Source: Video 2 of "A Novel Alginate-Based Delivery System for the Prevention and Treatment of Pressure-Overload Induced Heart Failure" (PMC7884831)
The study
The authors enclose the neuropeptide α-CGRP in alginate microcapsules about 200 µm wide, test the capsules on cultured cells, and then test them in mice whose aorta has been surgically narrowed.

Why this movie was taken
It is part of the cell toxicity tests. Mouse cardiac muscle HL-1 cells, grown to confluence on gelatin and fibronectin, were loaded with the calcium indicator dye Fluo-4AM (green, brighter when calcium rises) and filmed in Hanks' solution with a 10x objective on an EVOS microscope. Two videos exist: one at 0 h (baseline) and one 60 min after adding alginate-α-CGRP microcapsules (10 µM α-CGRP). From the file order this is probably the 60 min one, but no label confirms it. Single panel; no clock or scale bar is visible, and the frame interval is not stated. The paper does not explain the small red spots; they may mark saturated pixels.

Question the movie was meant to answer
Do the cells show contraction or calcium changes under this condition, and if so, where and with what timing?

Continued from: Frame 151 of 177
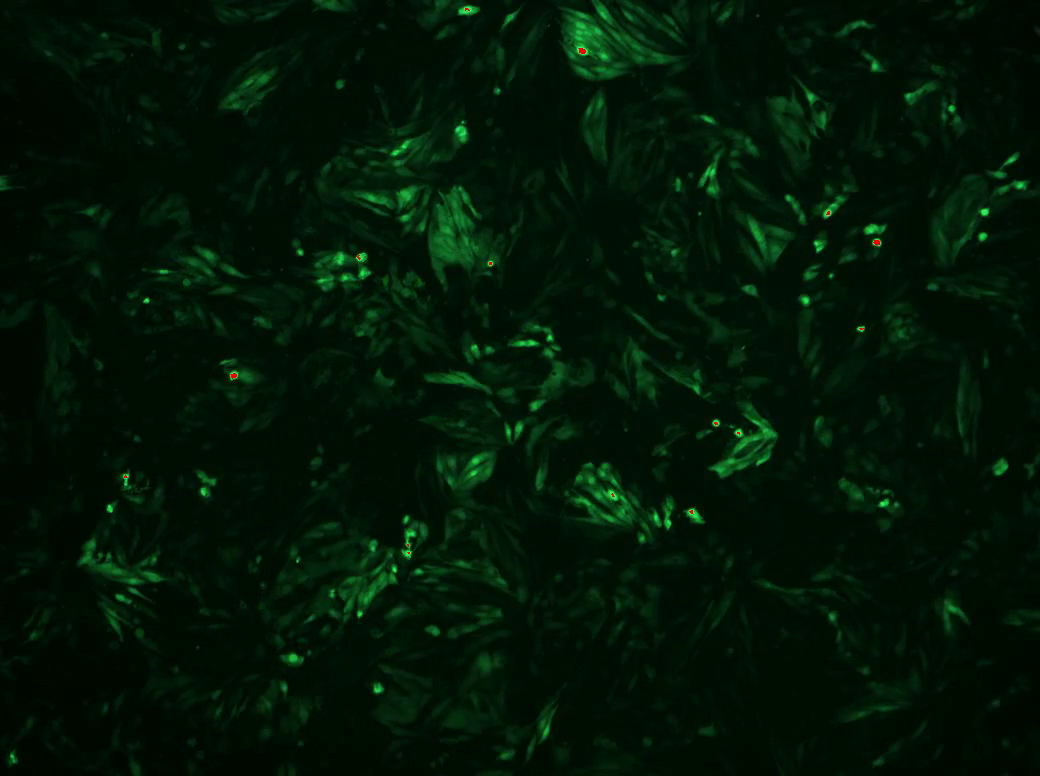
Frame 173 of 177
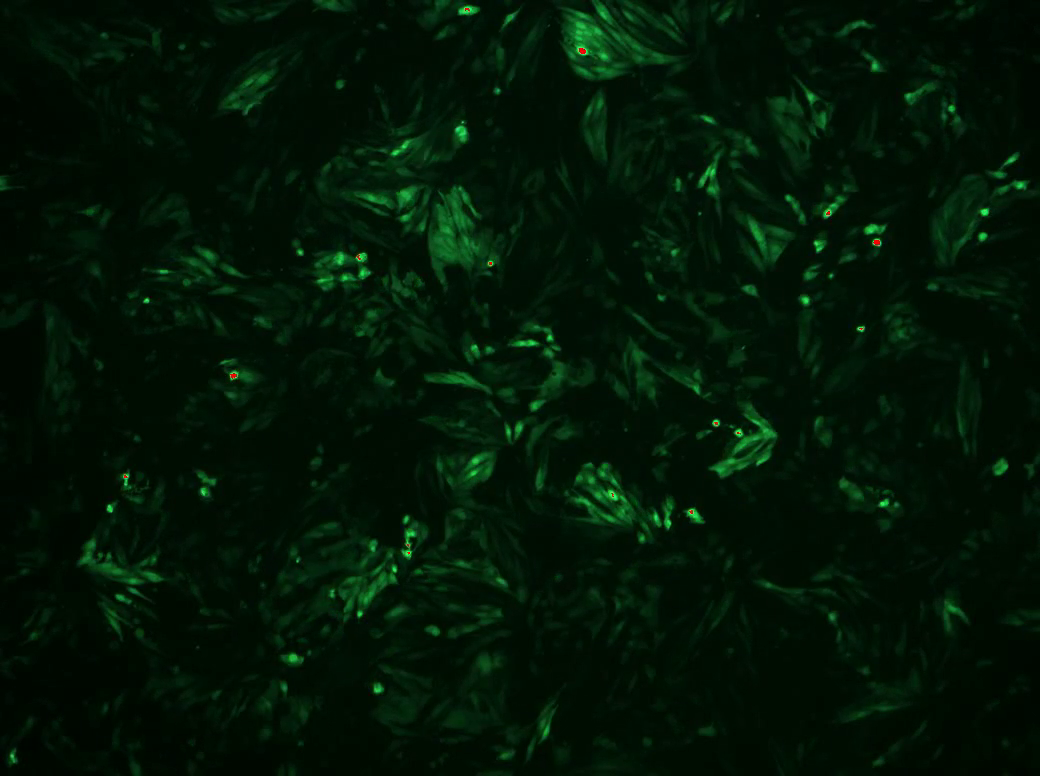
Single-cell calcium firing goes on through this stretch at about the same pace, with more than forty brief rises scattered over the culture. The spindle cell in the sparse upper-left region rises again near frame 157. A round cell near the lower-left edge flashes at 158, as it did at 11 and 86, so its intervals are close to 75 and 72 frames. The slender cell beside the lower-left fan fires near 161, and the spindle cell beside the large central bundle peaks near 161, its seventh transient at about 25 to 27 frame spacing. A compact cell near the upper-left edge fires near 170, after an earlier flash near frame 5.

The strongly firing cell of frame 136 stays quiet, and its surroundings show no widening zone of raised calcium.

Such spaced repeats fit cells that each refill and release, or each slowly depolarise and fire, without being captured by a common pacemaker. Clearance keeps working, because the cells return to low signal each time. The large spindle bundles hold their signal apart from slight fading across the field, probably bleaching, and do not shorten. Calcium cycling therefore persists without visible coordinated contraction, and its cause cannot be assigned to α-CGRP or the capsules.

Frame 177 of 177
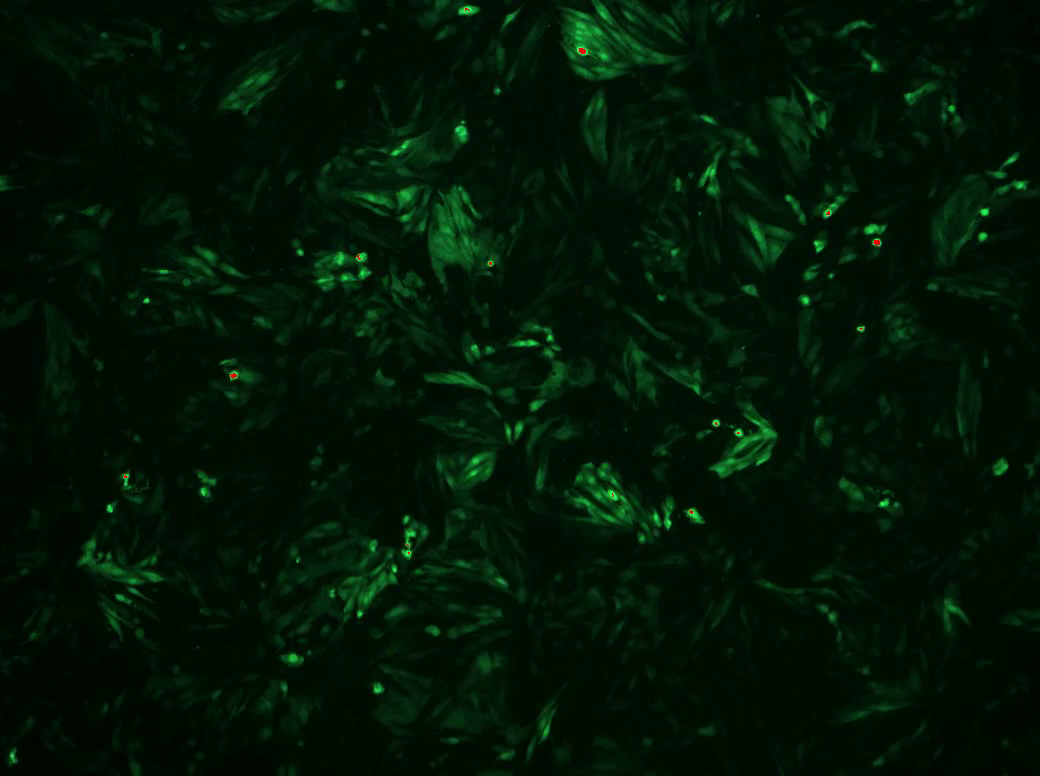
The recording ends with single cells still firing. At frames 175 to 177 the compact cell in the sparse lower-right region flashes once more, 28 frames after its flash at 148, and a compact cell in the lower-left fan also rises near 176. The large bundles stay level and keep their length, and the near-saturated round cells hold their signal.

Over the whole movie, calcium activity appears as brief rises in scattered cells, mostly compact but including some spindle cells, from the first frames to the last. Many cells fire repeatedly, and some keep nearly even intervals that differ from those of their neighbours. No wave crosses a bundle and no shortening is visible. Most cells therefore probably keep sealed membranes and a steady resting calcium, while a minority run their own release and clearance cycle. The movie shows only that the signal falls, not which transporter acts.

This is rhythm without coupling. HL-1 cultures mix cells of different maturity: one subclone showed spontaneous rhythmic Fluo-4 oscillations although no action potentials could be recorded from it (PMC3938655). Weak coupling, immaturity or cooling could explain the lack of a shared beat here. Neither harm nor benefit from α-CGRP or the capsules can be inferred from this movie alone.

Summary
HL-1 cells couple excitation to contraction through calcium: entry across the membrane triggers store release, myosin pulls on actin, and pumps and exchangers then clear the calcium. Gap junctions can make a sheet beat together. Here the large spindle-cell bundles keep their length, and their Fluo-4 signal only fades slightly with the whole field, probably by bleaching. Their brightness therefore reflects dye loading, thickness or resting calcium more than a shared transient.

Within this steady sheet, scattered single cells cycle calcium from the first frames to the last. Brief rises occur at roughly 160 places, with about a dozen under way at any moment. More than half of these places fire at least twice, and about 25 do so at fairly even intervals. A spindle cell beside the large central bundle peaks near frames 7, 32, 59, 83, 110, 136 and 161; a compact lower-right cell near 28, 58, 89, 119, 148 and 176; a round lower-left cell near 32, 71, 109 and 147. The small round cell in the left-hand bundle fires near 50 and again near 145. Cells return to low signal and fire again, which fits clearance with dye retained.

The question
Calcium changes: yes, throughout the movie, in scattered single cells. Most rises last about three to seven frames, and the regular cells repeat every 11 to 55 frames, typically near 29. Nearby cells fire together no more often than chance, and no wave crosses a bundle, so the timing is set cell by cell.

Contraction: none visible. No bundle shifts by as much as a thousandth of the field's width; smaller or very fast movements, or shortening of one small cell, could be missed at 10x.

Real rates cannot be given without the frame interval. The companion movie shows the same cells and is probably the 0 h recording. It opens with many cells bright at once and fading over about 25 frames, perhaps from handling or illumination. It then shows the same kind of uncoordinated firing, with somewhat more events per frame and longer ones (about 9 frames against 5). Independent cycling is therefore not peculiar to this movie. The difference cannot be assigned to α-CGRP or the capsules, because frame intervals may differ, the time labels are inferred and these two movies include no untreated culture filmed at both times.

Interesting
1. Many cells keep their own nearly regular rhythm while neighbours stay silent or follow another. A spindle cell right of centre even slows, from about every 8 to 11 frames early on to 12 or 13 late. Poor gap-junction coupling, or store oscillations that do not trigger action potentials, could explain this; an HL-1 subclone without recordable action potentials still oscillated and conducted slowly (PMC3938655). I am sure of the repeats and the independence, unsure of the cause. Connexin staining, a voltage dye and pacing with faster imaging would test it.

2. Some cells creep upward for many frames before they discharge, then return to or below the starting level: the compact cell below the central bundle (climbing from about 105, peak 136) and one in the central cluster (peak near 71). Store filling to a release threshold, or slow depolarisation, could produce this. I am fairly sure of the climb in these cells, less sure that it is general. Thapsigargin, ryanodine, an IP3-receptor blocker and nifedipine would separate the sources.

3. Neighbouring bundles differ persistently in Fluo-4 signal. Clonal or maturation differences could alter dye uptake or resting calcium; contractile and non-contractile HL-1 cells are known to coexist in one culture (PMC4490601). I am sure of the pattern, unsure of its meaning. Fura-2 imaging followed by staining for cardiac markers would test it.

